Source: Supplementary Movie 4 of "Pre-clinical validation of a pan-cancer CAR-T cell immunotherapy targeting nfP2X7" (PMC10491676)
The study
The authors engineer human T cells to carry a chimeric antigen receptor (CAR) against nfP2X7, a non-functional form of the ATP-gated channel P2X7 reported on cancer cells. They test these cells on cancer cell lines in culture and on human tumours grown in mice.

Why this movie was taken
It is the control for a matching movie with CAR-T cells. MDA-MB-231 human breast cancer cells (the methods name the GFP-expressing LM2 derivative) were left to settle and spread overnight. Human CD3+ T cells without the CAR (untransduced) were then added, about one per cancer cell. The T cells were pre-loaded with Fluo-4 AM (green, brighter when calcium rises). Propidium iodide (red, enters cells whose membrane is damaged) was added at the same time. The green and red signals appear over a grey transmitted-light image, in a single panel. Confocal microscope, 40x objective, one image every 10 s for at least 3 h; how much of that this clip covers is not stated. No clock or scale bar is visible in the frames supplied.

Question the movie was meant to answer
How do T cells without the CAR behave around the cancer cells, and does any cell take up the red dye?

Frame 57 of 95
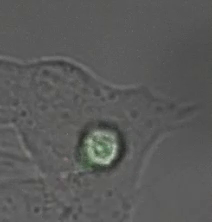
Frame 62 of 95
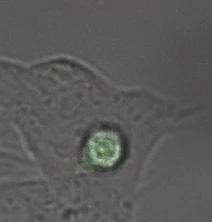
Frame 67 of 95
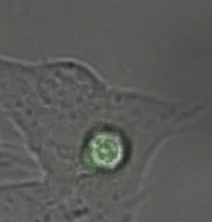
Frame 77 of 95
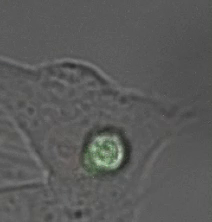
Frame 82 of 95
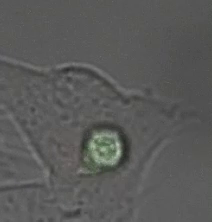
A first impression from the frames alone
Propidium iodide builds up slowly on one side of an untransduced T cell and gathers at its basal process. In the frames, a weak diffuse propidium iodide tint appears beside the lobe from about frames 60-65. It is clearer by frames 76-82, has a distinct spot by frames 84-86, and has a short trail toward the T cell's basal process at frames 89-95. The T cell's opposite side stays clear. Fully ruptured cells are known to stain their nuclei strongly, and that is not seen. Inference: a small, limited membrane lesion made or stressed at the adhesion, uptake of dye-bound nucleic acid by endocytosis, or stained debris trapped under the T cell. A local, graded dye signal in the no-CAR control matters because it sets the background against which CAR-dependent damage is judged.

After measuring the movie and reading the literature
Faint death-dye builds up in a control cell
In the control film, where the T cells carry no engineered receptor, one cancer cell slowly gains a very faint red "damaged membrane" signal beside one T cell, far weaker than in a killed cell, and one film cannot show that the T cell caused it.

The cause cannot be tested here: there is no raw channel, no film of cancer cells without T cells and no second control film. What is seen is one cancer cell in one movie, with red beside 1 of the 2 T cells touching it.

That cell slowly takes on a faint red signal on one side of the bright T cell, as the first reader said. In a region that follows the T cell, red excess rises from about 2 units near frame 57 to about 7 at the end (r = 0.97), while the sides away from it stay near 1. Cell-free areas and the neighbouring cell stay at 0.1-0.35, and the rest of the same cell rises slightly. A weak stain largely confined to one cell fits this better than camera drift.

Two details change the account. A red punctum is already there from frame 33. And the peak lies at the lower edge of the presumed nucleus, with the nucleus itself weaker. The smooth outline is partly made by video compression, so a cluster of vesicles could look like a cloud.

In the CAR-T film the same measurement finds a true kill: the cell body floods at frames 18-20 and the nucleus reaches about 61 units, against about 3 here. But that film also has a faint red patch beside a CAR-T cell from about frame 3, before the flood, cut off by the picture edge. I first missed it. If it belongs to the killed cell, weak red can come before lysis; ownership is unknown.

I weakly favour slow uptake or leak of a very concentrated dye (200 uM) into compartments beside the nucleus, with the T cell next to them by chance (about 42%). A small non-lethal lesion at the contact is close behind (about 30%): low-intensity cytosolic dye is a known perforin effect, and non-lethal hits at contacts are known. Against the lesion: a gradual rise, no late rise in the T cell's calcium dye, no red at the other contact, and about 0% lysis of these cells by untransduced T cells. Asking whether the red follows the T cell or the nucleus gave no clear answer.

The paper does not mention the signal in what I read, though its Fig. 5c control panel at "13 mins" shows a faint pink tint there. The signal is real but small: a caution about the zero level of this assay, not evidence of killing.

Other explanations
1. Small non-lethal lesion at the T-cell contact (about 30%). For: signal between lobe and nucleus, shallow gradient through the cell; in Movie 3 the flood starts on the T-cell side, and a faint patch beside that T cell precedes it (ownership unknown); low-intensity cytosolic PI is a published perforin effect. Against: steady rise with no step (r = 0.97); green signal of this T cell falls from 26 to about 13 with no late rise; 1 of 2 contact sites has no red; untransduced T cells lysed about 0% of MDA-MB-231 (Fig. 3a).
2. PI-stained debris or membrane under or beside the lobe (about 12%). For: puncta; red debris drifts through the corner at frames 22-29. Against: the diffuse growth spreads beyond the spot.
3. Light stress, or P2X7/large-pore dye entry (about 8%). Plausible, not tested by anything here.
4. Compression, chroma spill or green fading (about 8%). Block coding shapes the outline, and fading green next to the lobe would raise R-G there; but raw red also rises and other sides of the same T cell stay low.

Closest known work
Nearest, PMC3171411 (passages opened): low-intensity PI confined to the cytosol after perforin (Jurkat, HeLa), and subtle PI uptake in targets of antigen-specific CD8 cells, against bright nuclei in necrotic cells. Same: weak, mostly cytoplasmic PI. Different: added perforin or antigen, flow or still images. Left as new: only a gradual local time course in one cell beside a T cell without a CAR, cause unknown.
PMC8410835 (passages opened): perforin-dependent calcium entry at T-cell contacts, median 30 s, 90% followed by survival. Different: antigen-specific T cells, calcium not PI, brief events.
PMC3966854 (passages opened): ethidium uptake through P2X7, and spontaneous uptake with pannexin-1. Different: no T cells, other dye.
PMC6881447 (passages opened): PI only as a death readout. PMC9288431 (listing only): ESCRT membrane repair.
Ten searches found no paper on slow perinuclear PI beside CAR-negative T cells; titles and abstracts of open papers only.

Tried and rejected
Global drift: rejected, cell-free areas 0.1-0.2. Focus step: not supported, indices roughly flat from frame 55. Equal rise on all sides: rejected. Strong nuclear staining: not seen, about 3 against about 61 in Movie 3, at different display settings. One continuous punctum from frame 33 to 95: not shown. Feature of every contact: 1 of 2 only. Red fixed to nucleus or to T cell: inconclusive, 14 images. My earlier statement that Movie 3 shows no faint red before its kill: withdrawn, a corner patch is present from about frame 3.

